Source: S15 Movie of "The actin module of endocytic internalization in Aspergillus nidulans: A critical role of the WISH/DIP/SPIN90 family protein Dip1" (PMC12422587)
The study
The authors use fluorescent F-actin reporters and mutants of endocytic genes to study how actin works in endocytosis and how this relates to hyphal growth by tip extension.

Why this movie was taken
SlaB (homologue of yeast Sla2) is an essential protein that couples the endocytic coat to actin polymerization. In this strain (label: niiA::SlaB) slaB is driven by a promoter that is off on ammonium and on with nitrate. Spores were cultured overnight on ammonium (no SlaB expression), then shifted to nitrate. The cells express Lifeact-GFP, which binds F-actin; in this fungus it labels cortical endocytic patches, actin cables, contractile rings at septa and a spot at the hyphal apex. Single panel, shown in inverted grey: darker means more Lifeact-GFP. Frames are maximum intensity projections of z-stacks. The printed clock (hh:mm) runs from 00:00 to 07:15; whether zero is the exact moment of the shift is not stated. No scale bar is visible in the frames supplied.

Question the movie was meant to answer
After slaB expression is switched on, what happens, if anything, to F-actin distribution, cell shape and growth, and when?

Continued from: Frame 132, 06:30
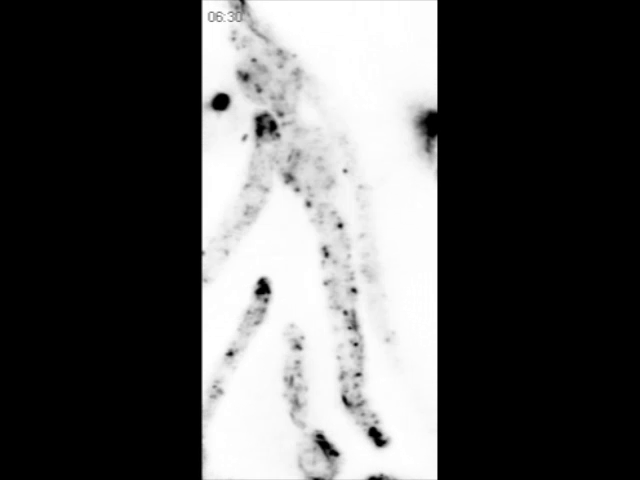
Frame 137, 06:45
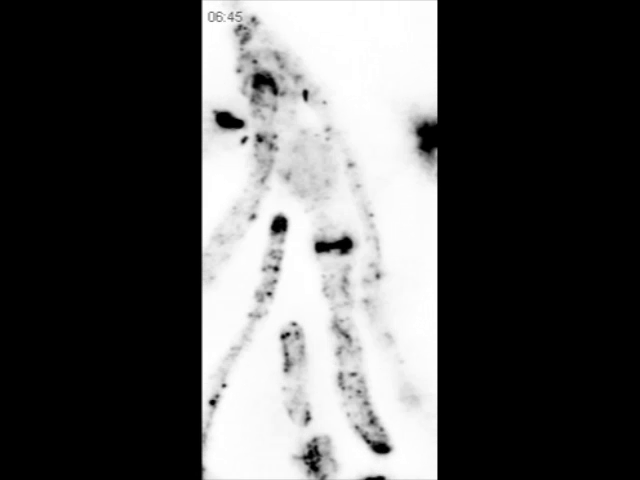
The lower lobe is probably dividing off its tube. A dense F-actin band, absent at 06:30, now spans the full width of the tube base, heavier at both ends as expected of a contractile ring seen edge-on. First septa commonly form here, and this band is far stronger than the brief one at 05:00, although closure is not yet shown. The lobe behind it has lost nearly all discrete foci, while the tube keeps patches along its shaft. Its tip gains less than half a width and is now full-width, with a compact apical cap and patches crowding both flanks; the narrowing at 06:30 did not last.

The upper entrant advances a little over one width across the upper cell behind a crescent-shaped cap, evidence for overlap rather than fusion. The lower one gains three to four.

The separate germling stays stalled as the bar in its body breaks into a coarse tangle, while a small focus sits at the rear of the tube. The neighbour's pale fixed bar darkens partly, so its fading at 06:30 may have been loss of focus.

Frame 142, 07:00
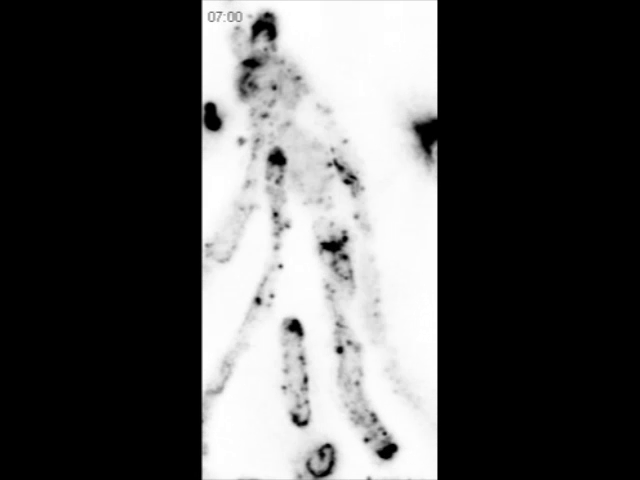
The contractile ring at the base of the lower lobe's tube loses its clean shape without clearing. Its full-width band gives way to a ragged clump in the same plane, with foci and loose strands trailing into the tube. A closing ring would leave a smaller, tidier spot, as at the neck, but in *A. nidulans* septal myosin II gathers in strings before the ring and leaves in strings after it constricts (PMC3281053). The clump could thus be a ring coming apart after partial closure or one reverting to a septal tangle, and septation is not proven. The tube's tip gains only about a third of a width, and its cap becomes rounder and two-lobed; growth may slow while actin serves the septum, though the entering hyphae do not slow.

The lower entrant advances three to four widths and reaches the joined pair. The upper one gains about two, carrying its horseshoe of F-actin past the upper cell and strengthening the case for overlap. Coarse actin is left in the upper cell's outer end.

The separate germling barely lengthens, but rebuilds a tip cap. A crescent of actin also lines the rounded rear of its tube, separated by a gap from a closed actin loop in the body, so the two may now be sealed off from each other by a septum. The adjacent fast hypha regains short bundles. The neighbour's large clump stays coarse, while its small bar fades to a faint spot.

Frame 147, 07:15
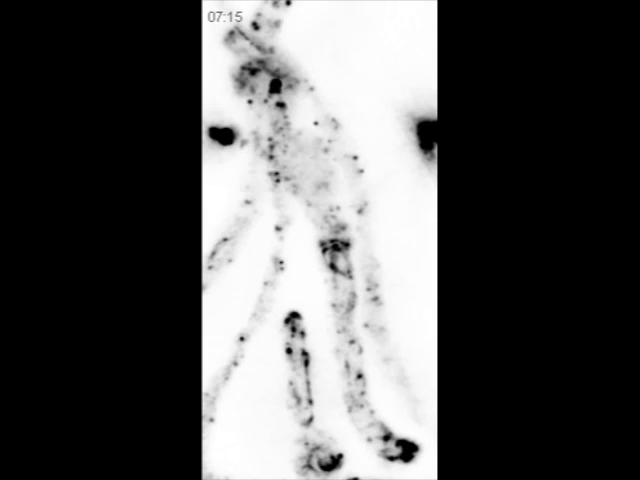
The lower lobe still holds septal actin at its tube base: the ragged clump is replaced by two thin transverse bands spanning the tube, with a looped strand on the tip side. This plane has now kept actin for half an hour, whereas the neck band cleared within 15 minutes. The pair could be a ring re-forming from a loose tangle, or actin on either side of a new septum, since in *Neurospora crassa* endocytic patches flank the septum as it forms (PMC4011870); closure remains unproven. Meanwhile the tip gains about two-thirds of a tube width as its cap opens into a broad, irregular cluster, so septal actin does not stop growth.

The lower entrant advances another three to four widths behind a compact cap, leaving cortical patches along its shaft; the upper one's tip has left the field. The fast hypha's short bundles give way to puncta.

The separate germling lengthens slightly, its body loop becoming a dense crescent, and the neighbour keeps its large clump while its small bar stays faint. Overall, tubes emerge from about 01:45–02:15 in the separate germling and 02:45–03:15 in the lower lobe. The lower lobe's long maintenance of one axis is what restored SlaB should allow, but recovery is uneven, and that tip forms no stable collar.

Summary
In a hypha, secretion extends the tip while cortical actin patches behind it drive endocytosis; SlaB couples those patches to actin polymerization. At 00:00 the SlaB-starved germlings are swollen, with coarse F-actin clumps and scattered puncta. The joined pair is probably one germling's spore body and stunted tube. Until about 01:45 it shifts actin between competing sites without growing. The separate germling's tube emerges first (01:45–02:15). The lower lobe holds one pole from 02:00, is blunt at 03:00 and a true tube by 03:15. It grows, unevenly, through 07:15, with patches along its shaft but a mostly actin-filled tip.

Faster hyphae are present at the field edge from 02:30, cross the field from 03:15 and again from 05:45, some with transient collar-like tips. Their earlier state is unseen, so I cannot say they recovered from the same arrest. Probable septal actin appears at the pair's neck (03:45–04:15) and the tube base (06:45–07:15). The separate germling nearly stops lengthening after about 04:00, and the neighbour never forms a visible tube.

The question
The movie answers partly. After the shift, F-actin changes from clumps in swollen cells to polarized tips with patches along tubes. Compare 00:00 with 03:15 for polarity and tube emergence, and 07:15 for sustained growth. Polarization precedes clear tube extension in the lower lobe (02:00–03:15). The strongest sign of recovery is that this lobe holds one axis for over four hours: without SlaB, *A. nidulans* can establish polarity but not maintain it (PMC5880334). Patches and a short tube alone are weaker evidence, because a companion recording of a SlaB-deficient germling shows both, with patches that stay in place.

It does not prove that SlaB caused this: SlaB is not imaged, no cells kept on ammonium were filmed alongside, and time zero may not be the shift. Few cells are followed. Sampling every 15 minutes cannot show patch turnover or endocytosis itself.

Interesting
First, the separate germling has patches and tip actin yet barely lengthens from 04:15 to 07:15, while its body forms strands, a loop and a crescent. It may still lack enough SlaB to maintain polarity, or a septum may have sealed the tube from its body. The arrest is clear, its cause uncertain. Fast imaging of patch turnover, FM4-64 uptake and a viability dye would help.

Second, the neighbour holds two kinds of persistent actin. A small fixed bar stays in place until 06:15, then fades. Larger mobile clumps appear from 03:30 and cover about four times their initial area by 07:15, while its cortical puncta largely disappear. They may be growing stalled assemblies, or that cell may be dying. FRAP of Lifeact-GFP, with tagged SlaB and Arp2/3, would test turnover and composition.

Third, the fast hypha extends about seven times faster than the lower lobe's average and shows a paler apex, while the slow tube keeps a cap. In *Neurospora crassa*, patches form an apical cap in slow germ tubes and a collar once extension is fast (PMC12387980). The lower lobe may simply not have reached that stage, rather than lacking SlaB; I am moderately sure, because fast tips here also show caps. Imaging secretory vesicles with tagged fimbrin would test it.

